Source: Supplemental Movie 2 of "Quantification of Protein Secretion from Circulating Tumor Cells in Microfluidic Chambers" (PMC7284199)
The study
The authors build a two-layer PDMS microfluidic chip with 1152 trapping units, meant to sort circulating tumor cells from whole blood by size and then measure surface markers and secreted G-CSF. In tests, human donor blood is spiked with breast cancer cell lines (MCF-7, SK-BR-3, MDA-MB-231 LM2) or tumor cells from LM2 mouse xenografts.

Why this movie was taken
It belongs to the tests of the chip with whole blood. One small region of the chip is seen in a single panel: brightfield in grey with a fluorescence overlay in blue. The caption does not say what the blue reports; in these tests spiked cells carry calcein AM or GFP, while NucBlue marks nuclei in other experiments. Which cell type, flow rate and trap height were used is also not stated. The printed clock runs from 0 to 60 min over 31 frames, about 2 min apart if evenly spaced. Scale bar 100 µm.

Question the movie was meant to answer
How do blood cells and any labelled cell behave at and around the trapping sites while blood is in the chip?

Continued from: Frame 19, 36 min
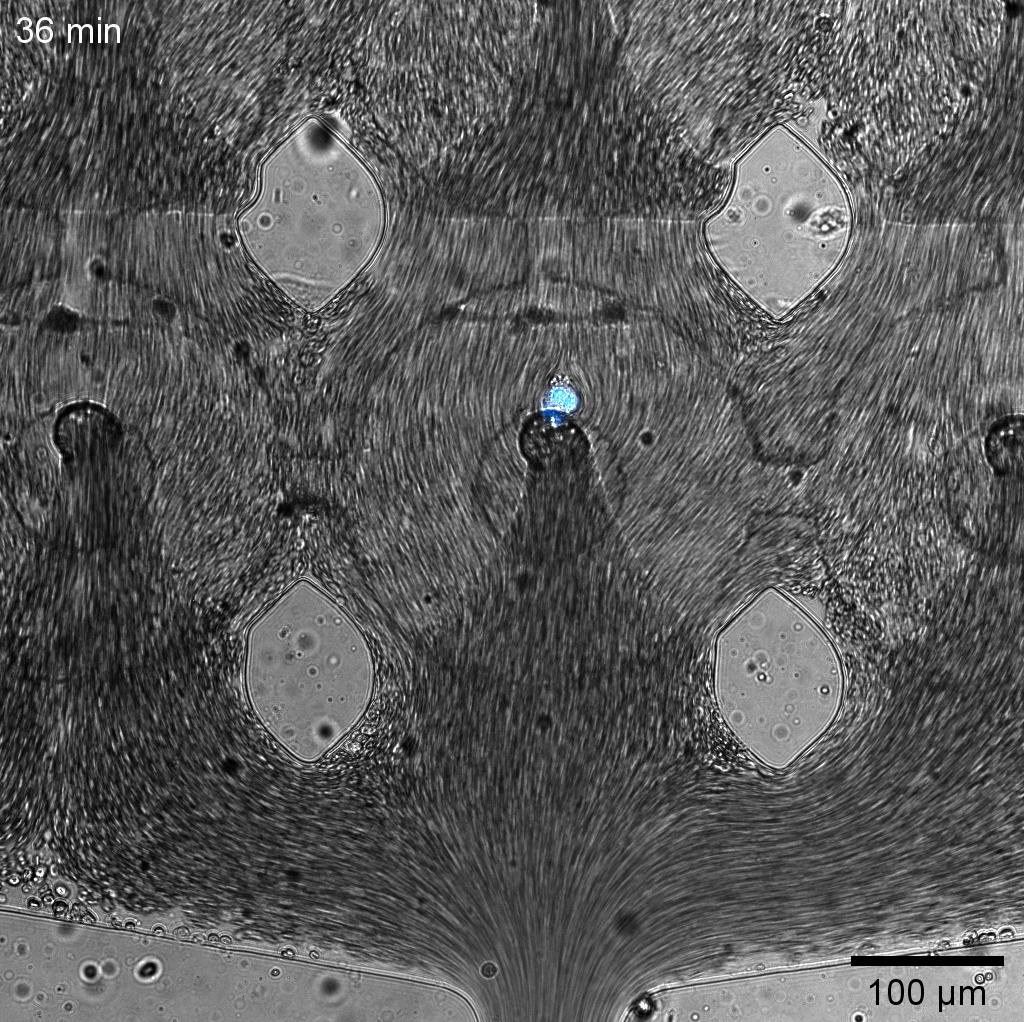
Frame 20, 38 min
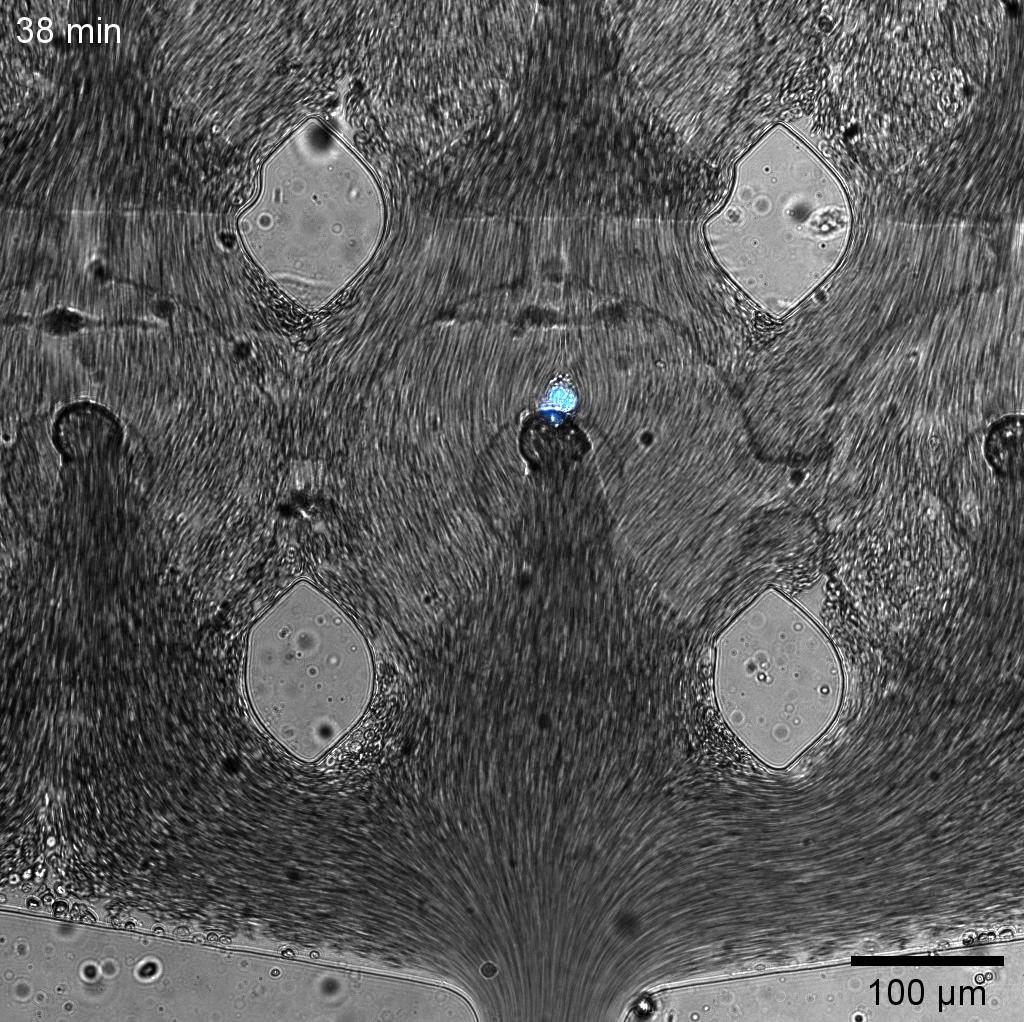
The captured object keeps edging through the gap. The lobe left inside the funnel tip is now about 10–11 µm deep, against 12–13 µm during the pause from 18 to 32 min, and it is dimmer than before. The body beyond the rim keeps its overall width of about 27 µm, so there is no sign of active spreading. Less and less of the object anchors it on the funnel side, which should make sudden release easier.

The unlabelled beads have reopened from a compact cap into a curved layer over the front and one shoulder, so the gathering I described was temporary. Beads have occupied this downstream face for about 20 minutes without clear net growth, which still fits surface blebs or a few attached platelets with looser material shifting among them.

Red cells have partly refilled the clear pocket at the lower-left chamber wall, and fewer linger along the upper right-hand pillar's lower flank, leaving a compact group at its tip. The neighbouring traps stay open.

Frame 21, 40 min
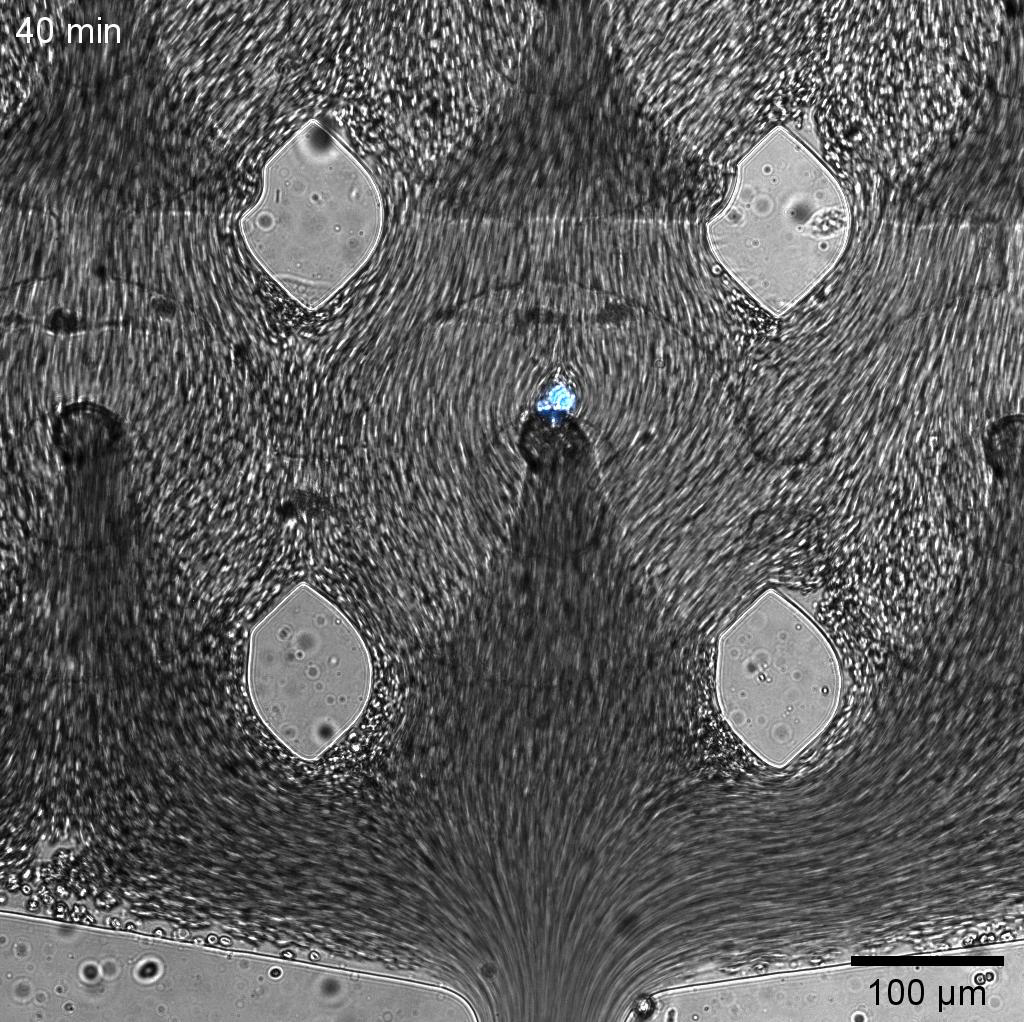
The captured object now has only about 30% of its labelled area left on the funnel side, in a lobe about 10 µm deep. Roughly three-quarters was there at the start, so over 40 minutes it has worked most of its way through the gap in small steps. In other filters, building pressure can likewise squeeze captured tumour cells through (PMC6406949).

Its surface looks lumpy, with a cluster of bright bodies on the left flank beside the rounded main body. These could be blebs or small attached cells brought into focus, so I do not read them as new blebbing or cell death. The beads on the downstream face lie beneath a pointed, partly clear wedge, with no net growth that I can separate from the change in focus.

The red cells' streaks are broader across the whole field but not shorter, and the pillar outlines have changed too, so focus explains the look and slower flow is not shown. Plasma has reopened the pocket at the lower-left chamber wall, and red cells still stream through the neighbouring traps.

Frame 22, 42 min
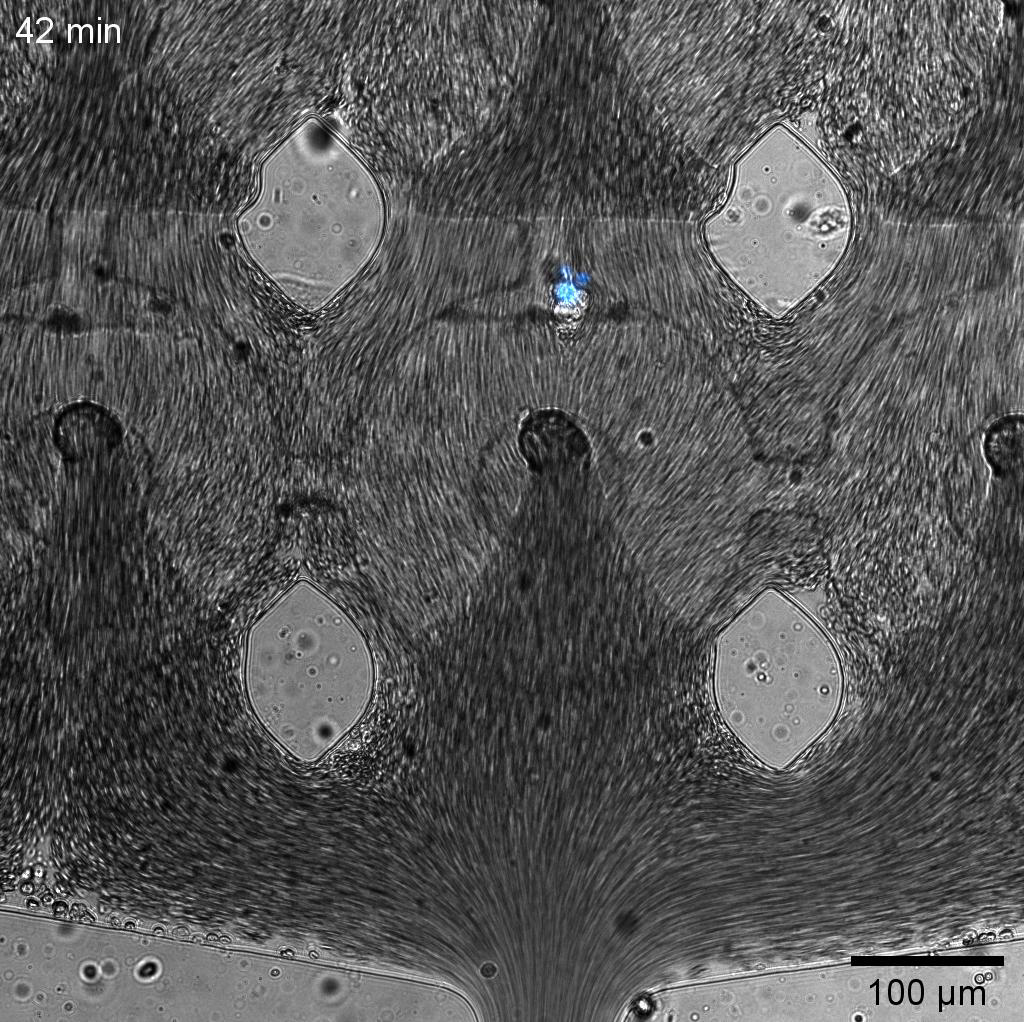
The trap has lost its labelled object after at least 40 minutes: most likely the object has finally squeezed through. The rim is bare, and a labelled object sits about 75 µm farther along, on the side toward which the captured one had been creeping. With flow running from funnel to rim to the next row, this is simple forward escape, and no reversal is needed. Once the last lobe cleared the rim, nothing would hold it against the drag. Loss of the first and arrival of a second cannot be excluded across a two-minute gap, but the gradual passage beforehand makes one object likelier.

The object is sharp while red cells streak, so it moves much more slowly than they do or has lodged briefly. Its signal shows a main body with two smaller lobes on the downstream side, supporting a cluster, though blebs or parts drawn out during passage would fit. Unlabelled granular material extends about 25 µm behind it, facing the trap. Either the earlier cap has rotated, or blood cells and debris held behind the object in the dark funnel tip came through with it.

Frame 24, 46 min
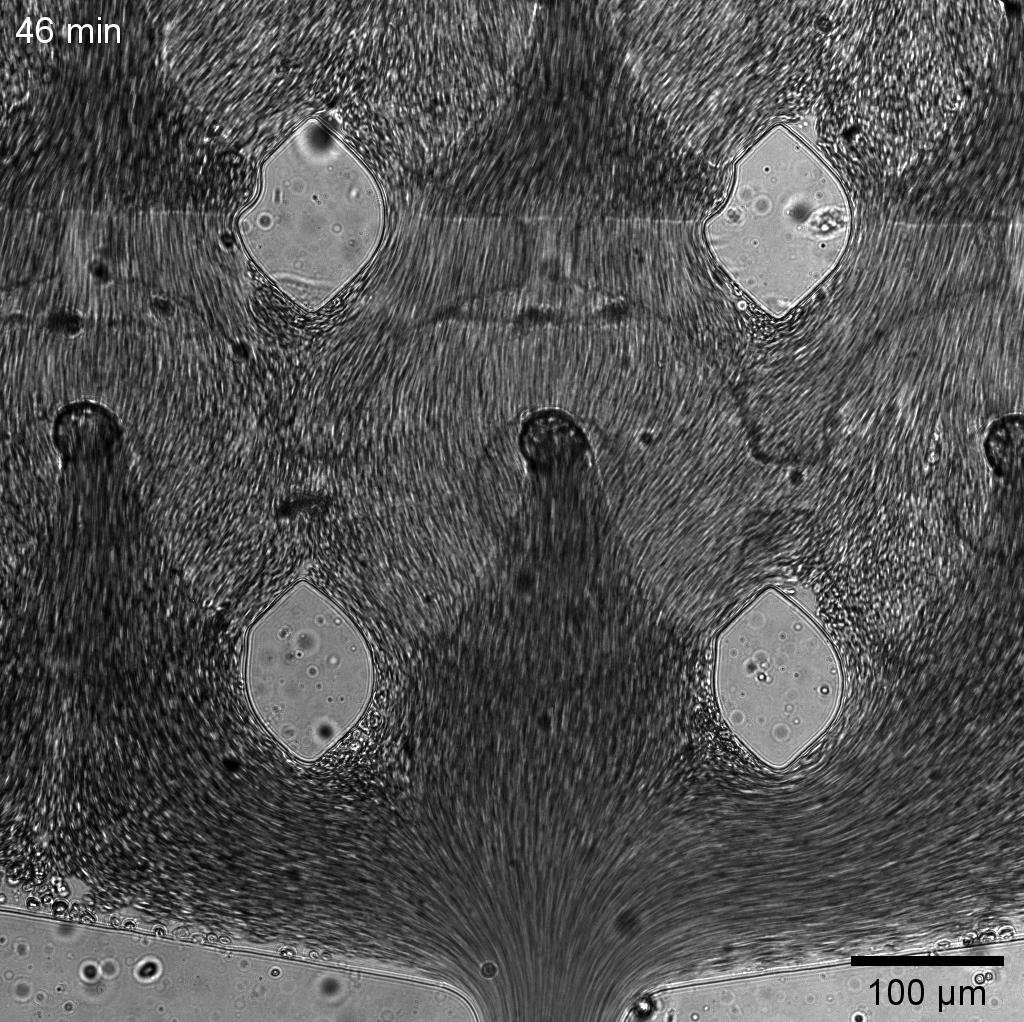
The labelled object has now left the region, so its stop beyond the trap was brief: it is gone by 44 min and has not returned by 46 min. The granular material went with it, which suggests it was bound to the object and not to the chip. Weak lodging or slow rolling that gave way to drag fits this better than firm adhesion.

Forward flow carrying it toward the next row explains its exit. That row's trap tip lies just outside the view, so recapture there is possible but not shown. The empty trap and its visible neighbours hold no labelled cell.

Red cells now cross the bare rim along nearly straight paths, without the wedge that formed behind the object, so the captured object had indeed been diverting them. Slow red cells remain crowded around the lower right-hand pillar's upper tip, but the array stays open.

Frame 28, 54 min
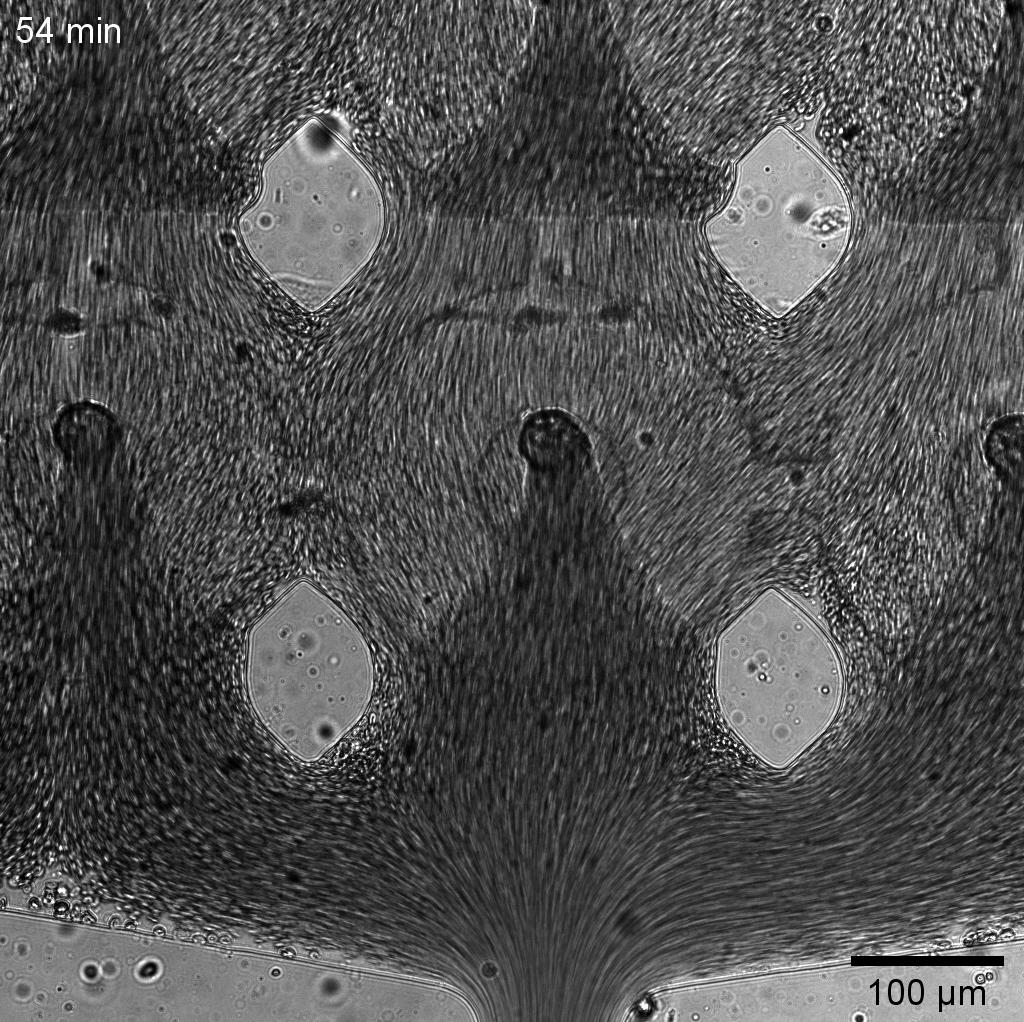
The traps stay open but empty: red cells keep streaming for another eight minutes, and no labelled cell is recaught or newly captured. With labelled cells this rare, the absence says little about capture efficiency. It does show that the bare trap has not filled with blood cells or visible clot after losing its occupant. Red cells still leave the funnel along nearly straight paths over the rim.

A small body on the trap's left shoulder looks the same as at the start of the run, so it is probably old debris or part of the rim, not a deposit laid down by this blood.

Individually resolved red cells still crowd the lower-left chamber wall, where low shear lets them settle or loosely aggregate, but this zone was slow from the first minute and shows no clear growth. Red cells have largely refilled the clear flank of the lower right-hand pillar, while plasma remains at the upper one's tip, so those pockets still exchange cells.

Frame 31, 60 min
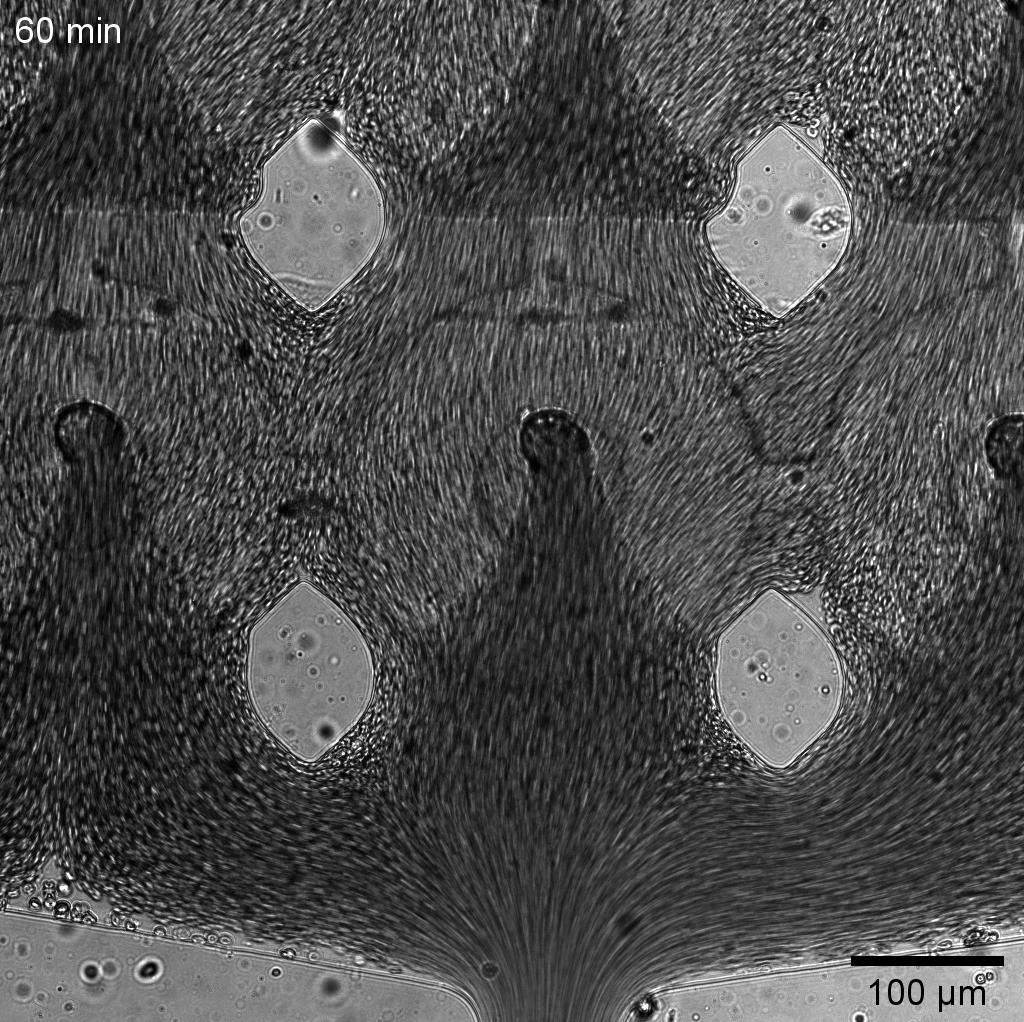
The array ends the hour open to blood but without a labelled cell: red cells still stream past the bare trap and its visible neighbours, with no recapture or progressive clogging. In this region, then, the chip passed blood throughout but kept its one labelled object for only about 40 minutes before it worked its way through the gap. This single loss cannot give a retention rate.

The bare rim looks as it did before the loss, including the small body on its left shoulder that has been there since the start. The captured object therefore left no visible residue behind at the gap.

At the lower-left chamber wall, plasma has reopened a pocket among the red cells, which favours loose, reversible settling. Plasma also clears the lower right-hand pillar's upper flank again, while red cells have partly refilled the upper pillar's tip. These slow pockets still exchange cells, with no sign of fixed clot.

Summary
The trap holds a labelled object by size, while deformable red cells stream through and around the array. The object, roughly 25 µm across, sat at the rim from 0 to 40 min but was not held still: it was slowly extruded through the gap. About three-quarters of its labelled area lay inside the funnel tip at 0 min, 56% at 4–14 min, just under 40% from 18 to about 32 min, and 30% at 40 min. The advance came as an early creep, a step at 14–18 min and a late creep, with pauses between. From 14 min its outer part showed two domains, which fits a small cluster or one lobed or blebbing cell.

At 42 min the trap was empty and a labelled object, probably the same one, lay about 75 µm beyond the rim, on the downstream side. It had left the region by 44 min, and no labelled cell was caught here afterwards. Red cells still streamed at 60 min, while slow pockets beside pillars and walls repeatedly filled with red cells and cleared to plasma.

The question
The movie answers this partly. Red cells keep moving past occupied and empty traps for the whole hour, without progressive clogging (0, 28, 60 min). They part around the captured object, rejoin beyond it, and linger only in slow pockets at pillar tips and along the chamber wall. The trap retains its labelled object for at least 40 min, while the object creeps through the gap (0, 18, 40 min), and then loses it (42–60 min).

Capture is therefore slow leakage in this one case, not permanent retention. One object gives no capture efficiency or retention rate, and the next row's trap lies just outside the view. The label does not establish identity or viability, and white cells cannot be distinguished. Streaks alone do not show flow direction; it is inferred from Supplemental Movie 3 of the same study, where red cells and a labelled cell move from a funnel's base to its tip, and from the way this object moved.

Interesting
1. The object passed through the trap in steps over 40 min. A soft body pressed against a gap may creep until a stiff nucleus, or the last cell of a cluster, slips under the rim. I am fairly confident of the forward passage, less so of what set the steps, and another object could have arrived at 42 min. Faster imaging with a nuclear label and a pressure log would test this, as would varying the trap height and pressure.

2. Beads about 3 µm across appeared on the object's downstream face at about 16–18 min, as it stepped forward, and granular material accompanied it at 42 min. In other work, tumour cells forced through narrow bifurcations shed fragments of about 1–11 µm (PMC11042361), and platelets can cover circulating tumour cells (PMC8582483). Persistence is fairly certain, identity is not. CD41 staining, platelet-depleted blood and a membrane dye would separate these.

3. The object's two or three domains suggest a cluster, which might pass a trap one cell at a time. Confidence is low to moderate, because one lobed or blebbing cell remains possible. Confocal imaging with separate membrane and nuclear labels, then comparing retention of single cells and clusters, would test it.

